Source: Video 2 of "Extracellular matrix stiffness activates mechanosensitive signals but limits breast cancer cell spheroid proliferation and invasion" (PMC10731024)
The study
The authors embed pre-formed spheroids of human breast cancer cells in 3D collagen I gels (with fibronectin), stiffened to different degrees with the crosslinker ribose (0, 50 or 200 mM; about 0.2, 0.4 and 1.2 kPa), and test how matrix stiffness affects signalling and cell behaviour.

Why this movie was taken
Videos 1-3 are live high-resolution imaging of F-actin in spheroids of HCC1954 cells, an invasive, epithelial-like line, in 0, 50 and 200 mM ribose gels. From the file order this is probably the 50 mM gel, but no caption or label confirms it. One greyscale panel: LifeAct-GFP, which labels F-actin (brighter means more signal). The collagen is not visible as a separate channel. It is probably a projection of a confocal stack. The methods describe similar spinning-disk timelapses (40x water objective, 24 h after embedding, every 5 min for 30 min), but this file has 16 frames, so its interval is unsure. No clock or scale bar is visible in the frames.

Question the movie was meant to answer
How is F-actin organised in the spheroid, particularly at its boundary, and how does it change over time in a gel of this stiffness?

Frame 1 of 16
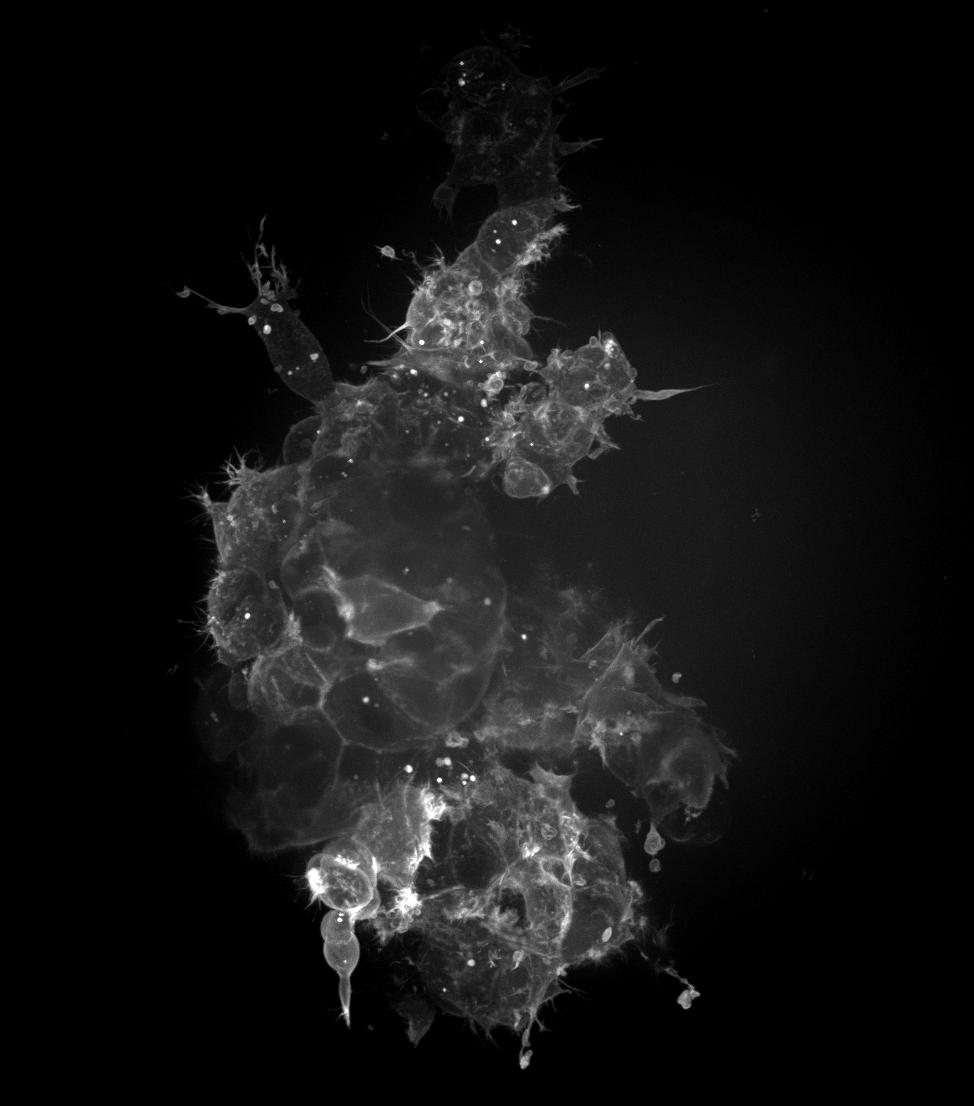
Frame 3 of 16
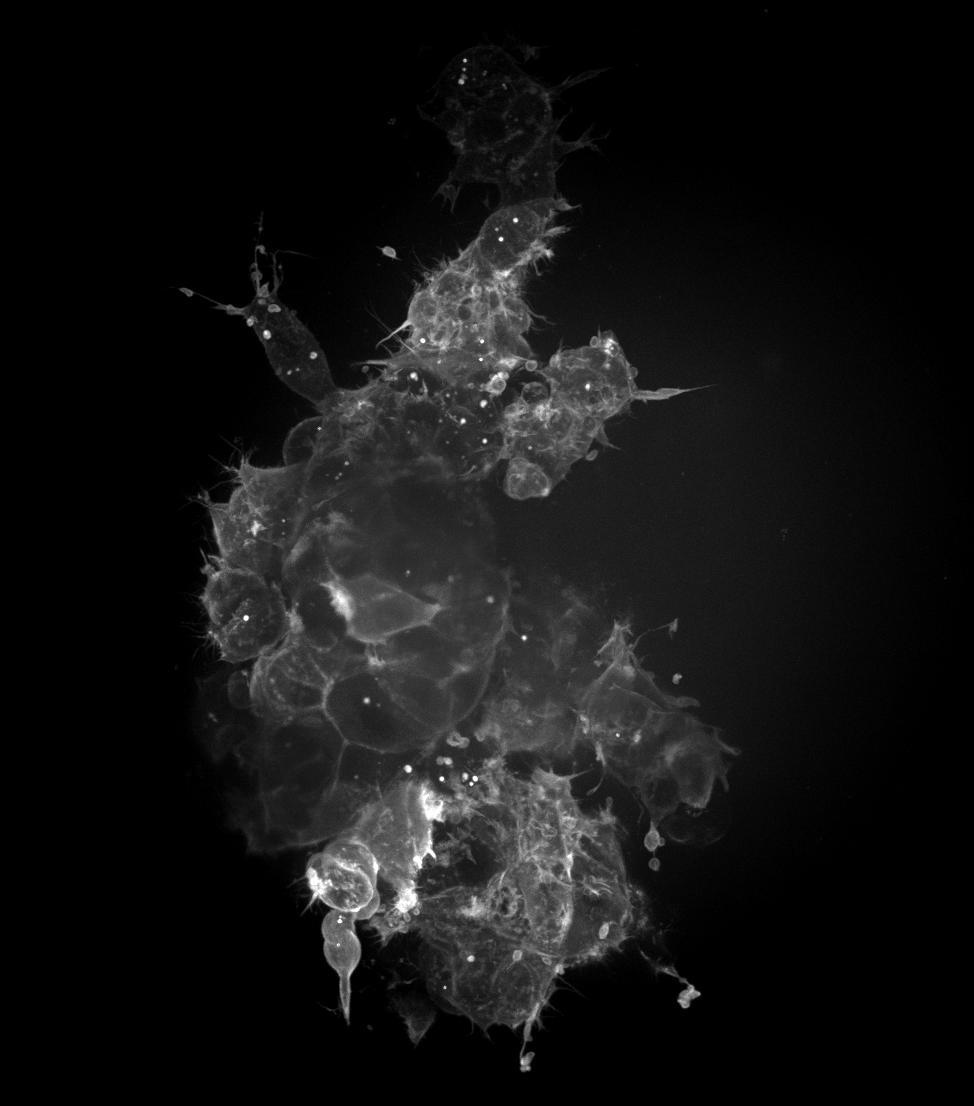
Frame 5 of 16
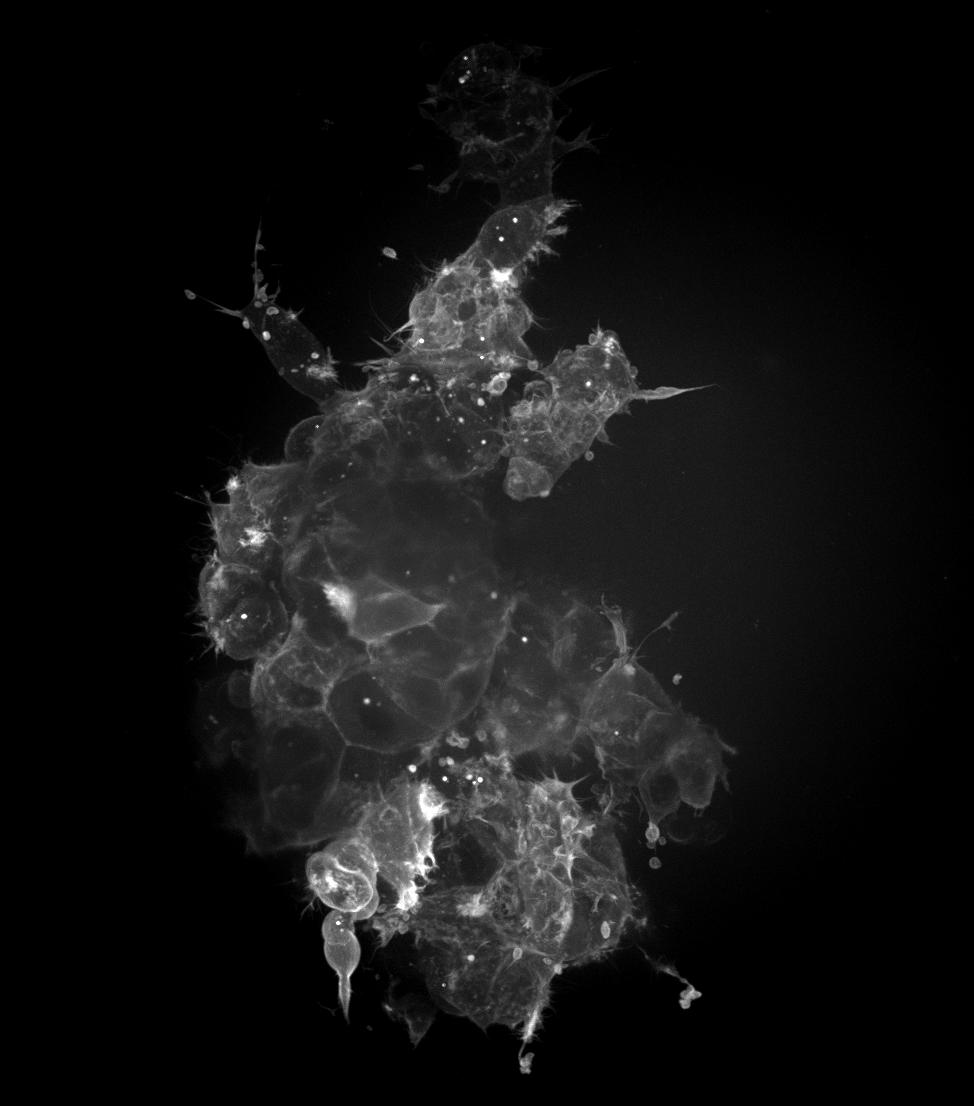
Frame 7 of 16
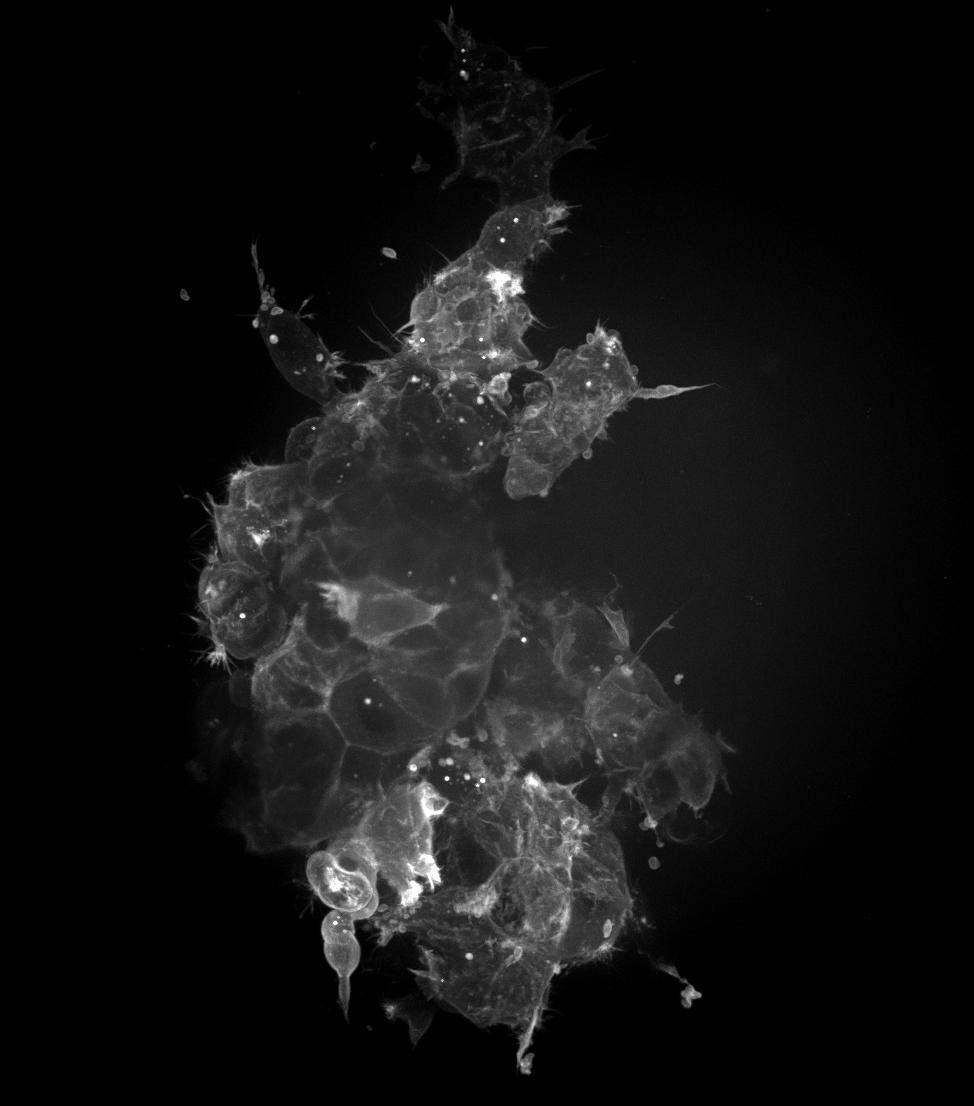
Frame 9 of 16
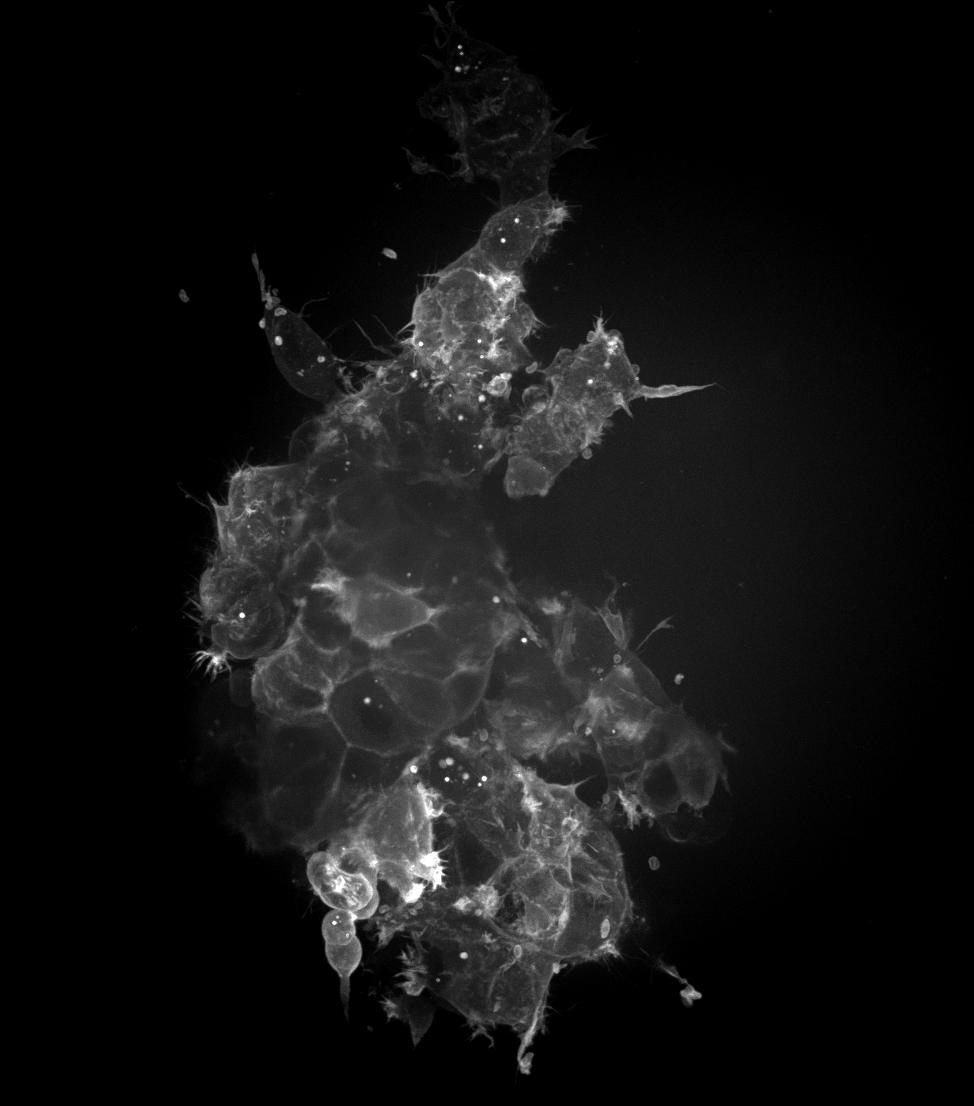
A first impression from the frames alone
An interior actin pulse returns to the same multicellular vertex. Seen: a compact focus is present in frames 1-3, absent from about frame 4 to frame 11, and back at the same vertex in frames 12-14. It then stretches along one border at frame 15. Neighbours keep their positions. Known: junctional RhoA-myosin pulses occur in epithelia and can reinforce or repair contacts. Inference: the vertex could be a repeated site of tension or junction leakage, so the pulse would maintain the contact and not exchange neighbours. Two pulses do not establish a period.

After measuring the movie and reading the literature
Actin flares twice at one cell corner
Inside one breast cancer cell clump, a small bright patch of actin fades and then reappears at nearly the same meeting point of several cells, but this is one site with two flares, and such a repeat is not more than chance would give.

Deep in this spheroid of HCC1954 breast cancer cells, just below a spindle-shaped cell, several cells meet at a point. The first reader saw actin flare there twice. That holds, for this 1 site and 2 flares. But the tests that would make it a repair or tension site either came out against it or cannot be run: repeats are not above chance, neighbours are not measurably drawn in, and there is no depth, junction or myosin signal.

Seen: in a fixed box the LifeAct signal peaks at frame 2 (104 grey levels), sinks to 68-74 through frames 5-11 and returns to 105 at frame 14. The flares lie about 5 pixels apart against the same cell corner. A nearby granule keeps its brightness and sharpness is steady, so focus, drift or bleaching cannot make this pattern. The fade is gradual, and the second flare ends as a V.

Inferred: the first flare has a side arm and leaves thin strands across a dark gap; the second is a plate that forks. I read this as a cell edge protruding or ruffling in a loose contact. A contractile pulse is less likely: the vertices on either side stay 110.5-114.3 pixels apart, no closer during flares (r=+0.28). The spindle cell does shorten and round slowly. Two structures at different depths remain possible.

Is the return special? With all events counted, 7 recurrent pairs are seen where 6.2 are expected (P=0.47). Without granule-like events, this site is the 1 pair among 26 events (P=0.35), or among 13 at a stricter threshold (P=0.12). Video 3's apparent excess (P=0.008) vanished once granule-like events were removed. In its favour, no such tight pair occurs in Videos 1 or 3 (0 of 2), and this site scores highest for on-off-on (68, next 47). But it was chosen for that, and random placement may over-predict close pairs, so the test is weak both ways.

The source paper uses these movies for boundary protrusions, filopodia and outer-cell actin flow. Figure 3F shows stills of this movie as 50 mM; Figures 2, 3 and 4 and Supplementary Figures 1-4 do not follow interior foci. The nearest paper I opened shows dynamic actin-rich protrusions at MDCK junctions; intermittent lamellipodia that close weak endothelial contacts are also described. What is left as new is the 3D carcinoma setting and one double flare.

Verdict: real observation, cause untested, probably ordinary. Longer z-resolved imaging with membrane and cadherin markers would decide.

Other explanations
1. Contractile RhoA-myosin pulse maintaining or repairing the vertex (first reader; about 15%). For: same place, vertices hold, no exchange seen. Against: distance between the left and right vertices is 110.5-114.3 px and is not shorter during the flares (correlation with focus intensity +0.28); the shapes are fanned and forked. Partly for it or neutral: the spindle cell's lower border position correlates -0.41 with intensity, but its 3 px shift is a slow one-way change. A contraction smaller than a pixel would be missed. Not excluded.

2. Two structures or depths overlapping in a projection (about 20%). For: probably a projected stack; 5 px offset and different orientation. Against: both touch the same corner of the granule-bearing cell; image correlation 0.78. Needs z-stacks, which are not available.

3. Focus, drift, bleaching or display artefact (<3%). Against: steady granule, sharpness and drift.

4. Division remnant or dying neighbour (about 2%). None seen locally.

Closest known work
Nearest: PMC10173786 (opened in passages): LifeAct imaging of MDCK monolayers shows frequent dynamic actin-rich, Arp2/3- and WAVE2-dependent lamellipodia-like protrusions at cell-cell junctions supporting integrity. Same: transient LifeAct clusters at epithelial contacts. Differs: 2D monolayer; no return to one vertex found in the passages read. What is left as new: only the setting (interior of one 3D carcinoma spheroid) and one site seen to flare twice.

PMC7815704 (opened in passages): review of junction-associated intermittent lamellipodia in endothelium, 1-5 um, about 5 min, formed where VE-cadherin is locally low and closing gaps. Differs: endothelium.

PMC4320108 (opened in passages): local lamellipodia in confluent endothelium, dependent on Rac1 and myosin II, with gap closing and a transient tricellular opening after thrombin. Differs: endothelium.

PMC8074759 (opened in passages): actin protrusions hold A549 spheroid cells together. Differs: aggregate formation.

PMC5629210 (opened): zonula adherens RhoA; no pulse result in the passages returned. PMC11888364 (abstract only): actin crosslinker at tricellular junctions under tension. Rho-flare papers are recalled, but searches did not return them, so that comparison is untested.

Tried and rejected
Focus, drift and duplicate frames rejected. Recurrence over random border placement, all events: Video2 P=0.47, 0.70; Video1 P=0.95, 0.96; Video3 P=0.008 low threshold, 0.79 high. Pairs viewed from Video1 and Video3 were mostly granules, bright cortex or one persistent focus, so the test was rerun without small events: Video2 P=0.35, 0.74, 0.12, 0.35; Video1 P=0.99-1.00; Video3 P=0.72-1.00, and the low-threshold excess in Video3 disappears. The test detects the target pair. Low counts in Video1 and Video3 suggest random placement over-predicts close pairs, so the test is weak. Drawing-in test found none. The on-off-on map ranked the target first, a selected maximum and not a test. The first all-movie script returned nothing. Interval and scale unknown: no period or size claimed.

